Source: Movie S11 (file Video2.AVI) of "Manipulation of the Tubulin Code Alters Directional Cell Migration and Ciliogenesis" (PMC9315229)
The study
The authors knock out, overexpress or restore tubulin tyrosine ligase (TTL), the enzyme that puts tyrosine back on the carboxy terminus of detyrosinated α-tubulin, in MDCK dog kidney epithelial cells. They test what the balance of tyrosinated and detyrosinated tubulin does in cell migration and epithelial morphogenesis.

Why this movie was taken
It is one of a pair filming EB1 in single, non-polarized cells; Movie S10 shows MDCK cells with TTL. Here the cells are MDCK ΔTTL (TTL knockout), subconfluent, on glass-bottom dishes, transiently transfected with EB1-GFP and filmed live by fluorescence microscopy at 37 °C. EB1 binds growing microtubule plus ends, so EB1-GFP (shown in grey) marks these as comet-like spots. There is one panel and one channel. Frames are 3 s apart; the printed clock runs from 0 to 63 s (the legend says 60 s). Scale bar 5 µm.

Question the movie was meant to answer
How do EB1-positive microtubule plus ends move in a cell without TTL, in which direction and how fast, for comparison with cells that have TTL?

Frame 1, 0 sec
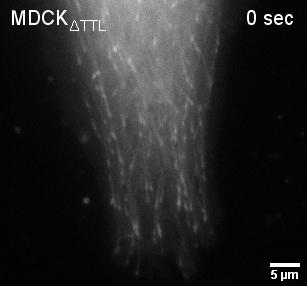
The system is the growing microtubule array of a single, non-polarized MDCK cell lacking TTL. Microtubules extend by adding GTP-tubulin at their plus ends, and EB1 binds the young lattice there, falling off as the GTP is hydrolysed and the lattice matures. EB1-GFP therefore reports growing ends, while paused or shrinking ends largely go unseen. Normally, carboxypeptidases such as the vasohibins remove the α-tubulin terminal tyrosine from polymer, and TTL restores it on released dimers. Without TTL, detyrosinated tubulin should build up and re-enter microtubules. In other work, tyrosine loss weakens plus-end recruitment of CAP-Gly proteins such as CLIP-170 and reduces disassembly by kinesin-13 motors, so growth and its guidance could change. EB1 itself does not depend strongly on the tyrosine.

Growth is active at the start: many EB1-GFP comets fill a broad, tapering extension of the cell, so losing TTL does not prevent plus-end assembly or EB1 loading. Most comets lie nearly parallel to the extension's long axis, a few cross obliquely, and some reach its distal margin. Fainter lines behind some comets probably reflect weak EB1-GFP binding along the lattice, perhaps from overexpression. The haze toward the thicker cell body is mostly soluble or out-of-focus EB1-GFP. Direction and speed need later frames.

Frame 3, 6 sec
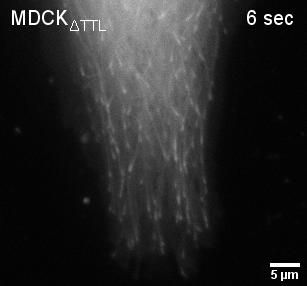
The microtubules are lengthening outward, so this array is oriented with most plus ends toward the distal margin and minus ends probably anchored nearer the cell body. EB1-GFP comets that can be followed through the interval move distally along the extension's axis. An oblique one near the cell body also advances distally. As EB1 keeps exchanging onto new GTP-rich lattice, the comet moves forward by tubulin addition rather than transport of the microtubule.

Growth speed varies from end to end. The faster comets advance about 2.5–3 µm in 6 s, roughly 0.4–0.5 µm/s, but a typical interior end grows nearer 0.3 µm/s, an ordinary rate for mammalian cells at 37 °C. One near the distal side margin covers only about 1 µm, perhaps slowed by contact with the cell cortex, and the end nearest the farthest tip creeps outward at about 0.25 µm/s. A faint comet elsewhere at the distal end fades, which could mean pausing, catastrophe or loss of focus.

The extension's outline hardly changes, so this growth is internal remodelling rather than protrusion. Directed growth persists without TTL; whether TTL loss alters its speed needs the matched control.

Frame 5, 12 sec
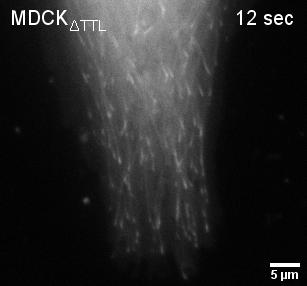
Plus-end growth continues outward but depends on where the tip is: faster within the extension, slow or stalled at its distal end. One oblique comet in the interior advances about 3.5 µm in 6 s (near 0.6 µm/s, faster than most). On reaching the side margin, it lines up with it, so the cell edge or a microtubule already lying there probably guides it.

At the farthest distal tip, the end that had been creeping outward completes its arrival: it gains roughly 0.5 µm in the first 3 s, then nearly stops, and EB1-GFP there becomes brighter. Cortical resistance or local regulators could be slowing tubulin addition. The EB1 still present means the end has kept some GTP-rich lattice so far; slow growth below what can be resolved, or another end joining it, could do this. Another distal end shifts by less than about 0.5 µm, and the distal side-margin comet again gains little.

Comets also appear nearer the cell body, through nucleation, rescue or entry into focus, keeping the array populated. The extension's outline stays put, so outward growth is not producing visible protrusion.

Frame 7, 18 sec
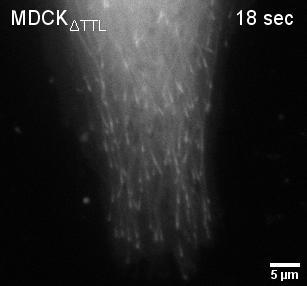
The microtubule array keeps renewing itself: ends growing through the extension replace those that stop at its distal margin. Interior plus ends still elongate fast, one oblique EB1-GFP comet advancing about 3 µm in 6 s (near 0.5 µm/s), while ends close to the distal margin gain only about 1–2 µm (0.2–0.3 µm/s). This supports slowing near the cell edge, probably through cortical resistance or factors that regulate growth there.

One comet at the distal margin barely moves for 3 s, then disappears, so its microtubule has probably paused or entered catastrophe; EB1-GFP cannot tell these apart, and loss of focus is possible.

The spot at the farthest tip still holds its place. A second comet now approaches it along nearly the same path at about 0.5 µm/s, perhaps guided by an existing microtubule. Successive arrivals could therefore sustain that spot, although no arrival is yet seen. I see no clear comet heading back toward the cell body, so without TTL outward polarity persists.

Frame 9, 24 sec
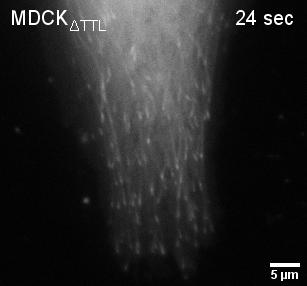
Plus-end growth brakes during the approach to the distal edge, so ends that ran fast through the interior arrive there slowly. The EB1-GFP comet heading for the farthest tip advances about 1.5 µm in the first 3 s (0.5 µm/s) but less than 1 µm in the next 3 s. Another end at the distal margin likewise slows from nearly 0.5 to about 0.2–0.3 µm/s, while an interior oblique comet still makes about 0.6 µm/s when it can be followed. Graded slowing fits rising cortical resistance or local regulators limiting tubulin addition, although shallow tilting out of focus could also shorten apparent travel.

The spot at the farthest tip has dimmed almost to the surrounding haze, while the approaching comet remains about 1.8 µm short of it. The end that reached the tip earlier has therefore probably stopped growing and lost its GTP-rich cap, by pausing or catastrophe; the neighbouring cytoplasm keeps its brightness, which argues against a general loss of focus. The new comet has not yet renewed the signal.

Several plus ends now lie along the distal edge without visibly pushing it outward. I still see no clear inward-moving comet.

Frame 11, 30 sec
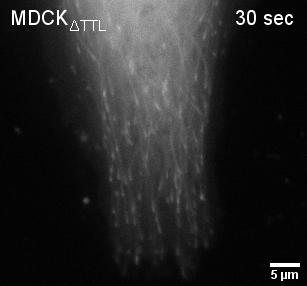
The array keeps delivering plus ends to the distal edge, where growth becomes slow and often ends. The microtubule approaching the farthest tip adds only about 1 µm in 6 s (0.2 µm/s), and its EB1-GFP comet now nearly reaches the faded tip spot. A second arrival could therefore bring EB1 back there, which makes successive growth at one site more plausible, although the two signals can no longer be separated cleanly.

Elsewhere along the distal edge, one end slows from about 0.5 to 0.3 µm/s, while others barely advance and dim, as expected when the GTP-rich cap shrinks before pausing or catastrophe; defocus remains possible. An interior comet behind them still advances about 2.5 µm (0.4 µm/s). Ends along both side margins make roughly 0.3–0.4 µm/s, much like typical interior ends, so the marked slowing belongs to the distal edge rather than to any contact with the cell's sides.

No traceable comet reverses, and the extension does not visibly protrude.

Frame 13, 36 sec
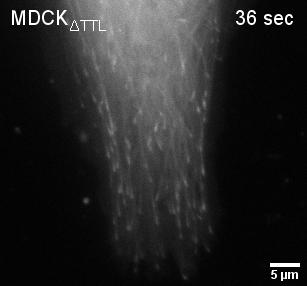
Microtubules keep growing outward and, along both sides of the extension, probably share tracks: EB1-GFP comets now follow one another in file along the side margins. Tips probably grow along the cell edge or existing microtubules, which would keep the array parallel. Order is looser near the cell body, where one comet lies almost crosswise, so the narrowing extension itself may help align growth.

Speed varies between ends and falls toward the distal edge. One interior end near the cell body advances at roughly 0.5–0.7 µm/s; one along the side margin makes about 0.4 µm/s, and another farther out on that margin below 0.3 µm/s.

At the farthest tip, the late-arriving end covers its last stretch by 33 s and then stops advancing, and the spot becomes compact and bright again. EB1 at this site was therefore renewed by a second microtubule end arriving along nearly the same path; the neighbouring cytoplasm does not brighten with it, so refocusing is an unlikely cause. The same place stops successive ends, as a local barrier or capture site would. Without TTL, the outward bias persists, still without visible protrusion.

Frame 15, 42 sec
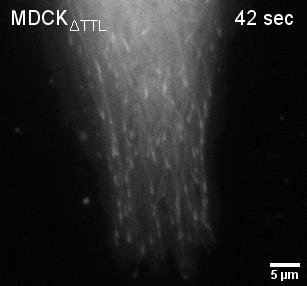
Microtubules keep extending outward, and ends running alongside the cell margin grow as well as interior ones, whereas ends meeting the distal edge head-on slow down. Along one side margin, an EB1-GFP comet advances about 1.5 µm and then 1.3 µm in successive 3-s steps (0.4–0.5 µm/s), and a group along the opposite margin makes roughly 0.35–0.55 µm/s, although crowding makes its members hard to tell apart. An interior end moves at about 0.4 µm/s. Lateral contact with the cortex therefore does little to limit tubulin addition.

At the distal edge, one end gains only about 1 µm in 6 s, two other comets vanish, and the farthest-tip spot, still bright at 39 s, dims by 42 s without advancing. These ends have probably paused or entered catastrophe, though defocus remains possible.

Near the cell body, well-defined comets appear at varied angles, including one crossing obliquely, while those farther out are nearly parallel. This supports alignment by the narrowing extension. No traceable comet reverses, and the extension does not visibly protrude.

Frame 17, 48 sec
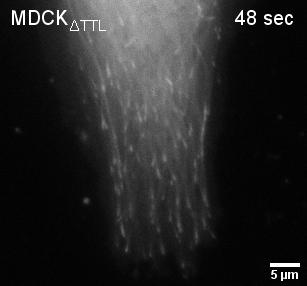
Microtubules delivered several plus ends to the distal edge together, and some of them, though not all, braked as they arrived. One EB1-GFP comet there slows from about 0.6 to 0.4 µm/s between successive 3-s steps, another from nearly 0.6 to 0.45 µm/s, and a third from about 0.3 µm/s almost to a stop. Neighbouring ends hold a steady 0.3–0.5 µm/s over the same 6 s. Braking that differs between adjacent ends fits each microtubule meeting its own local obstacle or regulator better than one uniform slowing of tubulin addition. An older comet there disappears, consistent with pausing, catastrophe or defocus.

At the farthest tip, the spot has dimmed without advancing, and another comet now lies about 1.8 µm behind it. I cannot trace its origin, but a further arrival is plausible.

Interior ends still grow at nearly 0.5 µm/s. One end along a side margin makes only about 0.3 µm/s, so speeds along the margins vary. Along the opposite margin, EB1-GFP merges into a long line, probably comets in file plus weak lattice binding. Outward polarity persists without TTL.

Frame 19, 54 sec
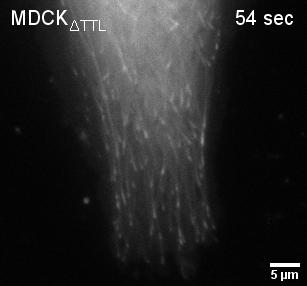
Another plus end apparently reaches the farthest tip, but growth is not sustained there. The trailing EB1-GFP comet advances about 1 µm and merges with the tip signal by 51 s. By 54 s only a faint haze remains, as expected if the GTP cap shrinks before pausing or catastrophe, though defocus is possible. This fits brief, successive arrivals at one site rather than one persistently slow end.

Braking also looks abrupt nearby: two ends advance at roughly 0.6 µm/s over the first 3 s, then barely move, one also dimming. Another distal end still creeps outward at about 0.3 µm/s, so ends stop individually rather than all at once. Interior ends continue at about 0.4–0.5 µm/s.

Along one side margin, the earlier long line resolves into at least two comets in file, supporting shared tracks. Near the cell body, comets still lie at varied angles. No traceable comet reverses without TTL.

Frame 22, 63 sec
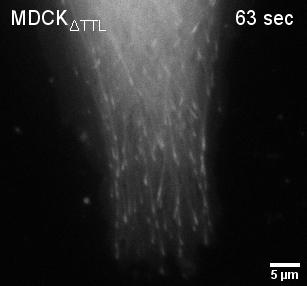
The array ends the movie in the same steady turnover, with new plus ends growing outward as older ones stall at the distal edge. One interior EB1-GFP comet can be followed throughout, its leading end gaining about 4.4 µm in 9 s (0.5 µm/s, toward the fast end of the range here). It changes from a compact spot to a longer streak without a lasting change in speed, so the streak may reflect slower maturation of the new lattice, weak binding behind the tip, or the microtubule lying better in focus.

Near the distal edge, one end creeps only about 1.5 µm in 9 s (below 0.2 µm/s), while a later comet follows it at roughly 0.3 µm/s. Several ends at one distal corner disappear, probably through pausing or catastrophe. At the farthest tip only haze remains and no clear comet arrives, fitting a site that shows EB1 only when an end reaches it.

Along one side margin, two comets in file advance together at about 0.4–0.5 µm/s, supporting a shared track. Without TTL, growth stays directed outward and slows at the edge; whether this differs from cells with TTL requires the paired movie.

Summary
Microtubules in this ΔTTL cell turn over continually inside a stable, tapering extension. Tubulin addition drives plus ends outward, and EB1-GFP marks each growing end, leaving when growth stops. At 0 s, comets already fill the extension, mostly parallel to its axis. From 6 s onward, every comet I can follow moves distally, so most plus ends point away from the cell body. Interior ends typically grow at about 0.3 µm/s throughout, most between 0.15 and 0.55, with some individuals near 0.6; ends along the sides are no slower. At the distal edge, the typical rate falls to about 0.2 µm/s, many ends stall, and some comets vanish, probably through pausing or catastrophe, though defocus is possible. New comets replace them. At the farthest tip, EB1-GFP comes in separate episodes: ends arrive at about 9–12 s, 33 s and, more weakly, 51 s, and after each the signal fades within several seconds. Along the sides, comets travel in file (36–63 s). The extension does not visibly protrude, so arriving ends alone do not drive visible advance over one minute.

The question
The movie answers direction clearly and speed approximately; the comparison it cannot answer alone. Without TTL, traceable EB1-positive ends move outward, nearly parallel to the extension's axis, at about 0.3 µm/s in the interior and 0.2 µm/s or less at the distal edge. The 0–18 s frames establish direction; 18–30 s and 51–54 s best show slowing; one interior comet followed from 54 to 63 s, a fast one, averages about 0.5 µm/s. Frames 3 s apart and crowding can confuse identities, and inward growth could be missed in the cell-body haze. In the paired Movie S10, one cell with TTL, comets inside a broad, rounded edge also head mainly toward the margin, and the same kind of estimate gives a lower typical speed, about 0.15–0.2 µm/s. The ranges overlap, the cell regions differ in shape, and there is one cell of each kind, so this only suggests that growth without TTL is not slower. Direction, speed and persistence need tracking across many cells.

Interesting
1. Plus ends slow near the distal edge, some abruptly while neighbours continue. Cortical resistance or local regulators could limit growth. I am confident of the slowing, unsure of the cause, because the membrane is unlabelled and ends may tilt out of focus. TIRF with a membrane marker, laser ablation of cortical actin and matched TTL-positive cells would test this.

2. Comets follow one another along the sides, while order is looser near the cell body. Microtubules may grow along existing ones, or the narrowing cell may align them. The file-like movement is fairly clear; shared tracks are probable. Two-colour imaging of tubulin and EB1, and cells on micropatterns of different widths, would separate these.

3. Successive ends reach the same farthest tip, stop there and lose EB1 within seconds. This could mark a preferred site for microtubule capture or simply a place where the edge blocks growth. In MDCK work, detyrosinated tubulin co-precipitates with focal-adhesion scaffold components and TTL loss enhances adhesion [PMC7892909], so an adhesion is one candidate. The repeated arrivals are fairly clear; my confidence in capture is low. Faster imaging with adhesion and CLASP markers, followed by CLASP depletion, would test it.

